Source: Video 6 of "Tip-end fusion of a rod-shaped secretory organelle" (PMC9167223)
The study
The authors film primary human umbilical vein endothelial cells (HUVEC) to study how Weibel–Palade bodies (WPB), rod-shaped secretory organelles storing von-Willebrand factor (VWF), fuse with the plasma membrane, and what the Rab27a effector Slp2-a does in this.

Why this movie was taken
It tests a Slp2-a mutant, DN, in which aspartates of the C2A domain critical for calcium binding are changed to asparagines. In earlier work its PI(4,5)P2 binding was unchanged, while its phosphatidylserine binding no longer depended on calcium. Green is Slp2a-DN-GFP; red is VWF-RFP, marking WPB; overlap looks yellow. Single-panel live confocal time-lapse, 10 frames, 498 by 498 pixels. Histamine (500 µM) was added by hand during acquisition; the frame of addition is not marked. The stated 5 frames per second is probably playback speed; real frame interval is not given. No clock or scale bar is visible.

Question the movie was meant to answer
How are the mutant Slp2-a and VWF signals distributed relative to each other, and does this change during histamine stimulation?

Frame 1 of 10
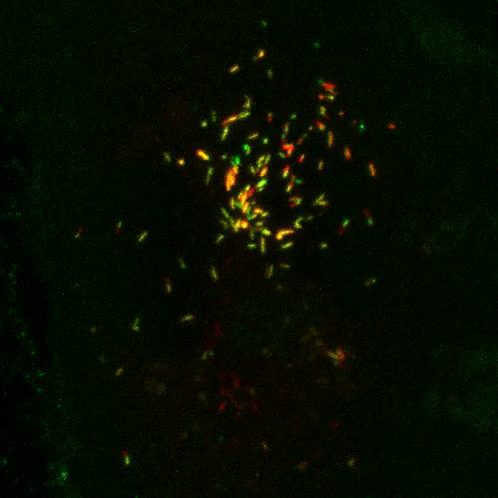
This endothelial cell stores VWF, coiled into tubules, in rod-shaped Weibel–Palade bodies ready for rapid release. Mature WPB carry Rab27a, which recruits Slp2-a through its N-terminal domain, while the C2A domain can reach for PI(4,5)P2 and phosphatidylserine on the plasma membrane, so Slp2-a could link granule to membrane. Histamine normally acts through its Gq-coupled receptor to raise cytosolic calcium, and WPB then fuse and expel VWF. In the DN mutant, phosphatidylserine binding no longer follows calcium, so the movie asks whether Slp2-a still sits on WPB and whether stimulation changes that.

Here the cell holds a large WPB store, with many rods crowded in one region, probably near the nucleus, and others scattered outward. Most rods carry both VWF-RFP and Slp2a-DN-GFP, so the mutation does not prevent WPB recruitment, presumably via Rab27a. The ratio varies: some rods are mostly VWF, perhaps immature WPB with little Rab27a, and a few puncta show Slp2-a alone. Side-by-side signals may reflect organelle movement between channel exposures. Only faint Slp2-a lies elsewhere, with no strong plasma-membrane outline in this plane. The cell is probably still resting, though the time of histamine addition is unmarked and one frame cannot reveal fusion.

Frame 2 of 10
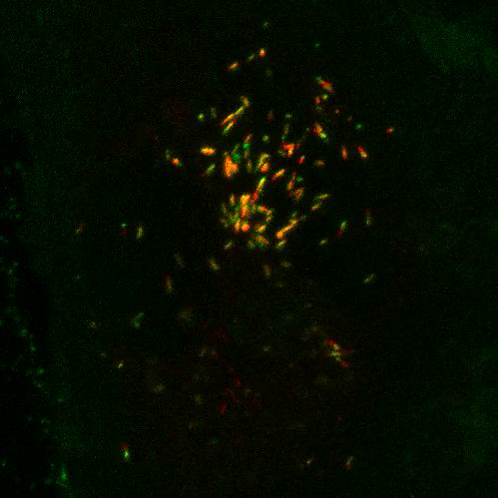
The WPB are being jostled and reoriented, and most of the store remains. Most rods near the presumed nucleus can still be matched to their earlier positions, having shifted or turned by about a rod length or less. This suggests tethering in crowded cytoplasm with local motor- or cytoskeleton-driven motion.

One rod well away from the cluster, beyond the presumed nucleus, changes more. It carried both proteins along a sharp rod and now lies in the same place as a broad, dim patch, with the peak of each signal cut to about a third, while several of its neighbours keep their rod shape. A WPB opening to the outside would lose its rod shape as its VWF tubules unpack, so this is a first exocytosis candidate, although leaving the optical plane would look similar in a single frame.

Slp2a-DN-GFP remains on most rods but falls more (by about a fifth) than VWF-RFP (by about a tenth). This could be early Slp2-a dissociation, but GFP bleaching or a small focus change would look the same. The two proteins still overlap as fully as before, apart from a few side-by-side pairs that keep their arrangement and are probably adjacent organelles or rods with uneven Slp2-a. No plasma-membrane enrichment appears.

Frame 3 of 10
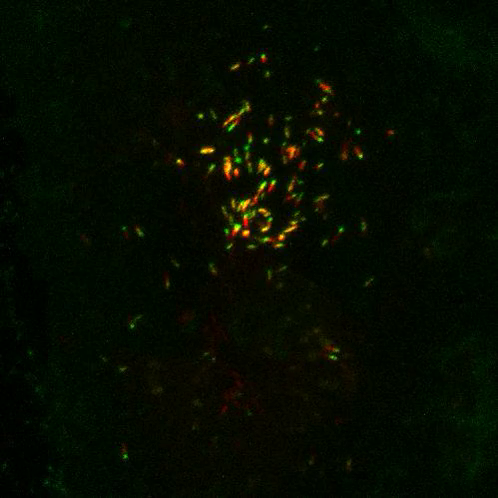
The cell probably has begun to secrete: the blurred patch beyond the presumed nucleus loses its Slp2a-DN-GFP to background while its VWF stays in place as a diffuse spot. Simple defocus should dim both proteins together. In other HUVEC work, secreted VWF sticks to the release site and disperses over minutes [PMC3214045], so this is probably VWF left at the surface after fusion. At the cell's outer flank, one VWF-rich rod also dims by about half and blurs.

Most WPB persist and can be matched. The dense group beside the presumed nucleus resolves into separate rods, several in an arc that was already partly visible. Total WPB-associated VWF falls by about 15%. Focus contributes, because Slp2-a puncta in the neighbouring cell fade at the same time, so I cannot convert that fall into a number of secreted organelles.

Slp2a-DN-GFP stays on the remaining WPB but becomes more uneven, with Slp2-a at one end and VWF at the other in several rods or close pairs. The opposite order elsewhere argues against a channel shift. A faint, branching VWF signal lacking Slp2-a persists away from the cluster, probably VWF in the ER or Golgi before Rab27a recruitment. No plasma-membrane enrichment of Slp2-a appears.

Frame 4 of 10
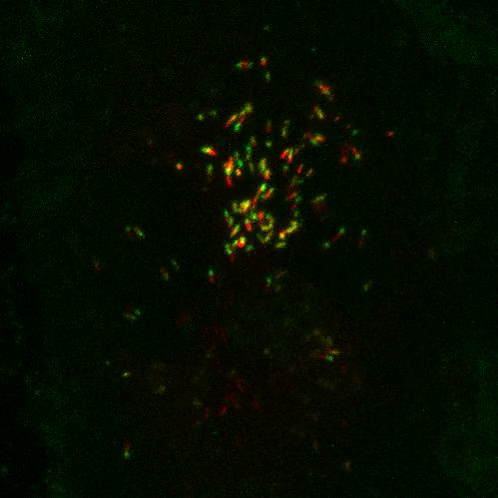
Two more WPB on the cluster's outer flank appear to discharge. Rods that carried both proteins give way to diffuse VWF patches at the same sites, with Slp2a-DN-GFP at background there. Nearby rods stay sharp, so a general focus change does not explain them; they are probably VWF left at the surface after fusion. WPB-associated VWF falls again, to about a third below the start, by a mixture of secretion and focus change that I cannot separate.

Most of the store remains. One clump in the upper cluster separates into distinct rods, while the arc beside the presumed nucleus becomes more compact and several rods along its lower edge move or drop out of focus.

The clearest change on the remaining rods is polarity. Slp2-a and VWF now overlap poorly on about a quarter of the organelles, twice as many as in the last frame, with Slp2-a toward one end. One isolated rod at the cluster's edge goes from full overlap to this arrangement. Many offsets point the same way while the whole field drifts slightly, so movement between exposures may exaggerate it. A nearby flank rod keeps Slp2-a at the end it already favoured, however, which fits redistribution along the organelle. Slp2-a shows no plasma-membrane enrichment.

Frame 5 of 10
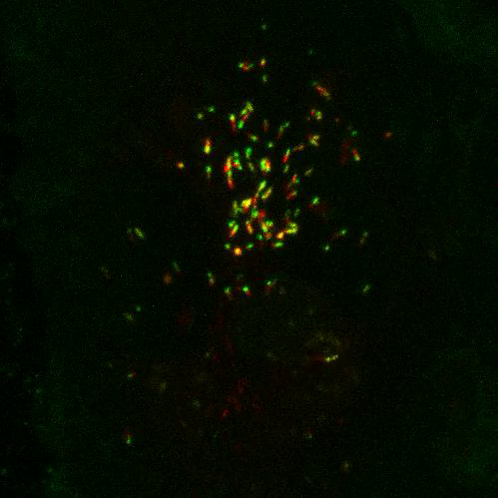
A WPB collapses from rod to sphere. The isolated rod lying farther out between the cluster and the cell's side, elongated until now, becomes round and more uniform, with its VWF strong and some Slp2a-DN-GFP still on it. In other endothelial imaging, this collapse marks the opening of a fusion pore as the VWF tubules lose order [PMC4169479]. An end-on rod would also look round, so its Slp2-a and VWF need to be followed. The diffuse VWF patches at the outer flank and beyond the presumed nucleus stay in place without Slp2-a, as expected for VWF left at release sites.

The rest of the store keeps turning and changing neighbours, and total VWF no longer falls. The curved group beside the presumed nucleus opens into separate rods, while two small Slp2-a-rich puncta with some VWF appear just beyond its edge, having moved out or risen into focus. A second round body, bright and already compact, sits at the cluster's lower edge and still overlaps Slp2-a.

The rod that became polarised in the last frame swings by about a quarter turn, and its Slp2-a-rich and VWF-rich ends turn with it. That supports Slp2-a being concentrated at one end of the organelle, although movement between exposures could contribute.

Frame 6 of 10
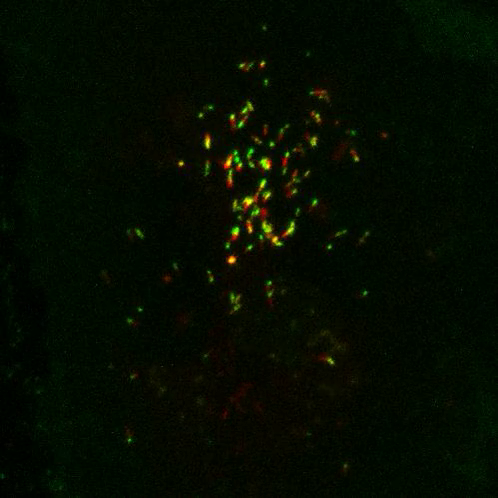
The dimmer round body now behaves like a fused WPB. It stays exactly in place and loses about two-thirds of its Slp2a-DN-GFP, while its VWF drops by only about a fifth. A drop in focus should lower both alike, so Slp2-a is probably leaving the organelle membrane after fusion. Retained VWF does not argue against this: in other work, fused WPB can stay round with immobile VWF inside [PMC4169479], and secreted VWF leaves the release site with a half-time of several minutes at 37 °C [PMC3214045]. Within the cluster, a blurred VWF body is also losing its Slp2-a without moving far.

The bright round body at the cluster's lower edge differs. It has moved about its own width or slightly more away from its neighbours, keeping both its VWF and its Slp2-a, so it is probably a compact or end-on organelle in transit.

Just beyond that edge, the two Slp2-a-rich puncta have come together, while rods on the other side line up in a curve, perhaps around an obstacle or along shared cytoskeletal tracks. One flank rod now overlaps more fully, but Slp2-a still lies toward one end of many rods. No membrane enrichment appears.

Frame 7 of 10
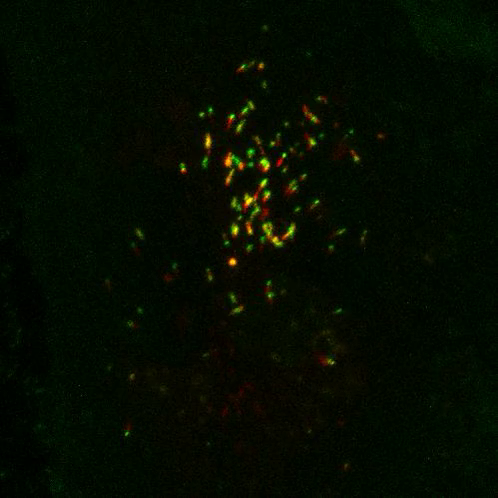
The remaining WPB are nearly stationary while a few travel farther, which suggests firm tethering with occasional motor-driven runs. VWF holds at the level reached a few frames ago, so no further large discharge occurs here. The curved row beside the presumed nucleus keeps its shape, probably held by shared cytoskeleton or packed around an obstacle. At the cell's outer flank, two adjacent WPB separate, and at the cluster's upper edge a rod appears to leave one group and line up with another.

The dimmer round body away from the cluster keeps its VWF in place as its Slp2a-DN-GFP falls close to background, strengthening the case that it has fused. The diffuse VWF patches also persist.

The bright round body barely moves now and keeps both VWF and Slp2-a. It may be docked, held on cytoskeleton, or newly fused: a wild-type WPB filmed in this study rounds up at fusion and keeps both signals for a time.

This still interval is a useful test. Slp2-a stays displaced toward one end on about as many organelles as before, including a flank rod that hardly moves. Movement between exposures therefore cannot explain most of the separation, and Slp2-a is probably concentrated at one end of these WPB. No membrane enrichment is visible.

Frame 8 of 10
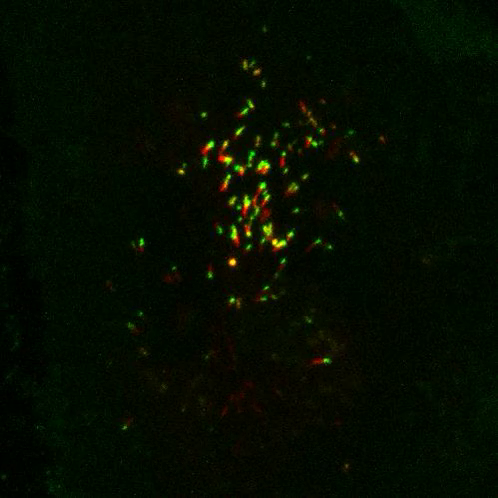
The WPB become more mobile again, while their VWF holds steady, so the near-stillness of the last interval was only a pause. On the cluster's outer flank, a rod with overlapping signals is replaced by a tilted one with Slp2a-DN-GFP and VWF at opposite ends, probably the same organelle turned. The curved row beside the presumed nucleus loses most of one arm, so those rods are less firmly held than I suggested.

Slp2-a and VWF now separate along many rods at once, with poor overlap on about a quarter of the organelles. The round body keeps full overlap, which excludes a uniform channel shift. Shared motion during the field's slight drift may add to the offsets, but the near-stationary flank rod still carries Slp2-a at the same end, so concentration of Slp2-a at one WPB pole remains the better explanation.

The outlying round body has now lost nearly all its Slp2-a, while its VWF stays as a blurred spot at the same place. The patches on the outer flank also remain, fainter and more spread. Together they fit fused WPB whose VWF disperses slowly from the release site. Slp2-a shows no membrane enrichment.

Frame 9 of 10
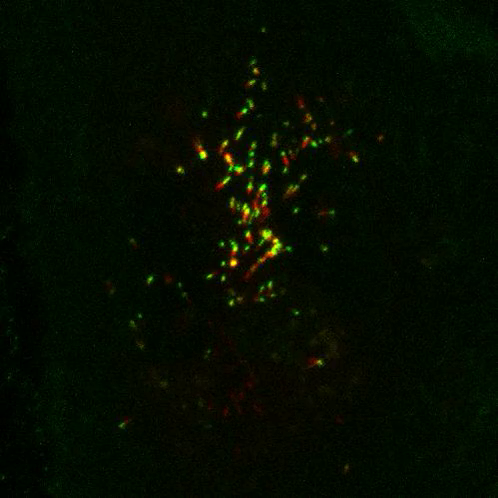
The remaining WPB keep rearranging, with only a slight further fall in VWF. Near the presumed nucleus, a long VWF-bearing row now slopes away from a compact group, restoring an arm that seemed lost in the last frame, so the arm probably moved or left focus rather than being secreted. Slp2a-DN-GFP is strong at the near end and weak at the far end. This could be several rods lined up along a track, or one long WPB, but it has no release event to mark it as an expelled VWF string.

On the outer flank, a bright rod seems to swing so that its Slp2-a end now points the other way, while several rods in the cluster and other isolated rods keep their earlier order. Overlap is somewhat fuller overall than in the last frame, but the persistence on individual rods again supports Slp2-a concentrated toward one WPB end.

The bright round body stays put and filled with both proteins as neighbours close in. The outlying round body remains a VWF spot almost without Slp2-a, so its loss of Slp2-a is lasting rather than a flicker. One outlying pair dims, possibly by leaving focus. Slp2-a shows no membrane enrichment.

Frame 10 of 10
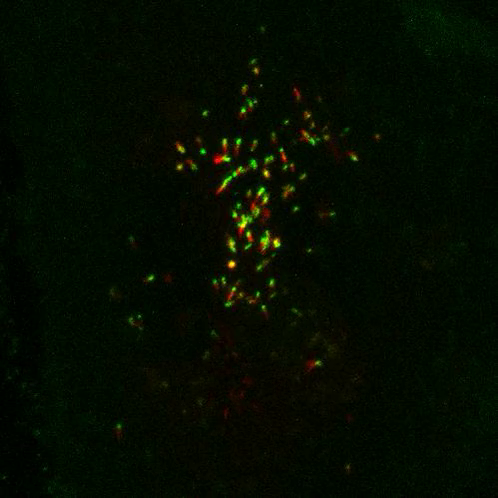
The cell ends the movie with many VWF-filled WPB still being rearranged, but with less stored VWF than at the start. The long row beside the presumed nucleus breaks up into compact groups and a faint rod, while a curved, Slp2a-DN-GFP-rich row forms higher in the cluster. Such quick assembly and dispersal suggests several rods lining up, perhaps along shared cytoskeletal tracks, and makes the single long WPB I considered less likely.

The outlying round body remains a VWF spot with almost no Slp2-a, at the place where the rod collapsed, and faint VWF patches still mark the other sites. These are the best evidence of exocytosis in this cell. The bright round body stays put with both proteins, so whether it is docked, fused or simply compact is undecided. Near the upper flank, a compact, VWF-bright body now sits beside an Slp2-a punctum where a rod carried both. A turned rod, neighbouring organelles or early rounding would all fit, and no later frame can decide.

Across the movie, mutant Slp2-a stays on the remaining WPB but moves from overlapping VWF along most rods to lying toward one end of many. It leaves bodies that appear to have fused and shows no membrane enrichment. The link to histamine is probable rather than proven, because its addition is unmarked.

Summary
Endothelial cells store VWF in WPB until calcium-raising agonists such as histamine trigger fusion with the plasma membrane. Rab27a on mature WPB is thought to recruit Slp2-a, whose C2A domain can bind plasma-membrane lipids.

In frame 1, a large WPB store crowds one region, with scattered rods outside, and most rods carry Slp2a-DN-GFP overlapping VWF-RFP. The real interval is unknown, so I time events by frame. Between frames 1 and 4 the VWF held in WPB falls by about a third, then stays nearly level to frame 8 and ends about 40% below the start. Some of this is focus change, but part is probably secretion. In frames 2–4 an isolated rod and two flank rods give way to diffuse VWF patches without Slp2-a, and in frame 5 an outlying rod rounds up, then loses its Slp2-a by frame 8 while its VWF stays in place. Secreted VWF is known to linger at release sites for minutes [PMC3214045]. The remaining WPB turn, shift and regroup. From frame 3 many carry Slp2-a toward one end.

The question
The movie answers both parts, the second with less certainty. Mutant Slp2-a begins along most WPB, so the DN mutation does not abolish recruitment. Poor overlap with VWF rises from about 3% of organelles in frame 1 to 24% in frame 4, and then varies between 7% and 23%, with Slp2-a at one end. Movement between exposures does not account for most of it: separation did not increase with organelle speed, and one nearly still rod kept its order from frame 4 to frame 10. No plasma-membrane enrichment is visible in this plane.

The study's wild-type cell shows a similar passage from full overlap to Slp2-a-positive tips, and its close-up shows one such WPB rounding up at fusion. The KQ cell loses even more VWF, yet its median overlap hardly changes. So calcium-dependent phosphatidylserine binding is probably not needed for polarisation, while a feature lost in KQ, presumably PI(4,5)P2 binding, may be. These are single cells, and the histamine addition is unmarked, so the link to stimulation is probable rather than proven, and the mutant's effect on the amount of secretion is unresolved.

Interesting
1. Slp2-a gathers at one WPB pole even without normal calcium binding by C2A. In other work PI(4,5)P2 accumulates at WPB fusion sites just before fusion [PMC7442956], so a pole touching such a patch may capture Slp2-a. I am moderately confident of the pattern, less so of the cause. Simultaneous two-channel TIRF with a PI(4,5)P2 sensor, and acute PI(4,5)P2 depletion, would test it.

2. Bodies that appear to have fused lose Slp2-a while VWF persists (outlying body, frames 5–8; flank patches, from frame 4). Slp2-a may spread into the plasma membrane or detach. I am fairly confident of the sequence; the fate of Slp2-a is a guess. External VWF antibody and a pH-sensitive luminal probe would confirm fusion, and Rab27a co-labelling would show whether it leaves too.

3. The bright round body moves outward up to frame 6, then hardly moves to frame 10 while keeping VWF and Slp2-a. It may be docked, fused but unemptied as the wild-type close-up allows, or a compact or end-on WPB. Confidence is low; the same fusion probes would decide.

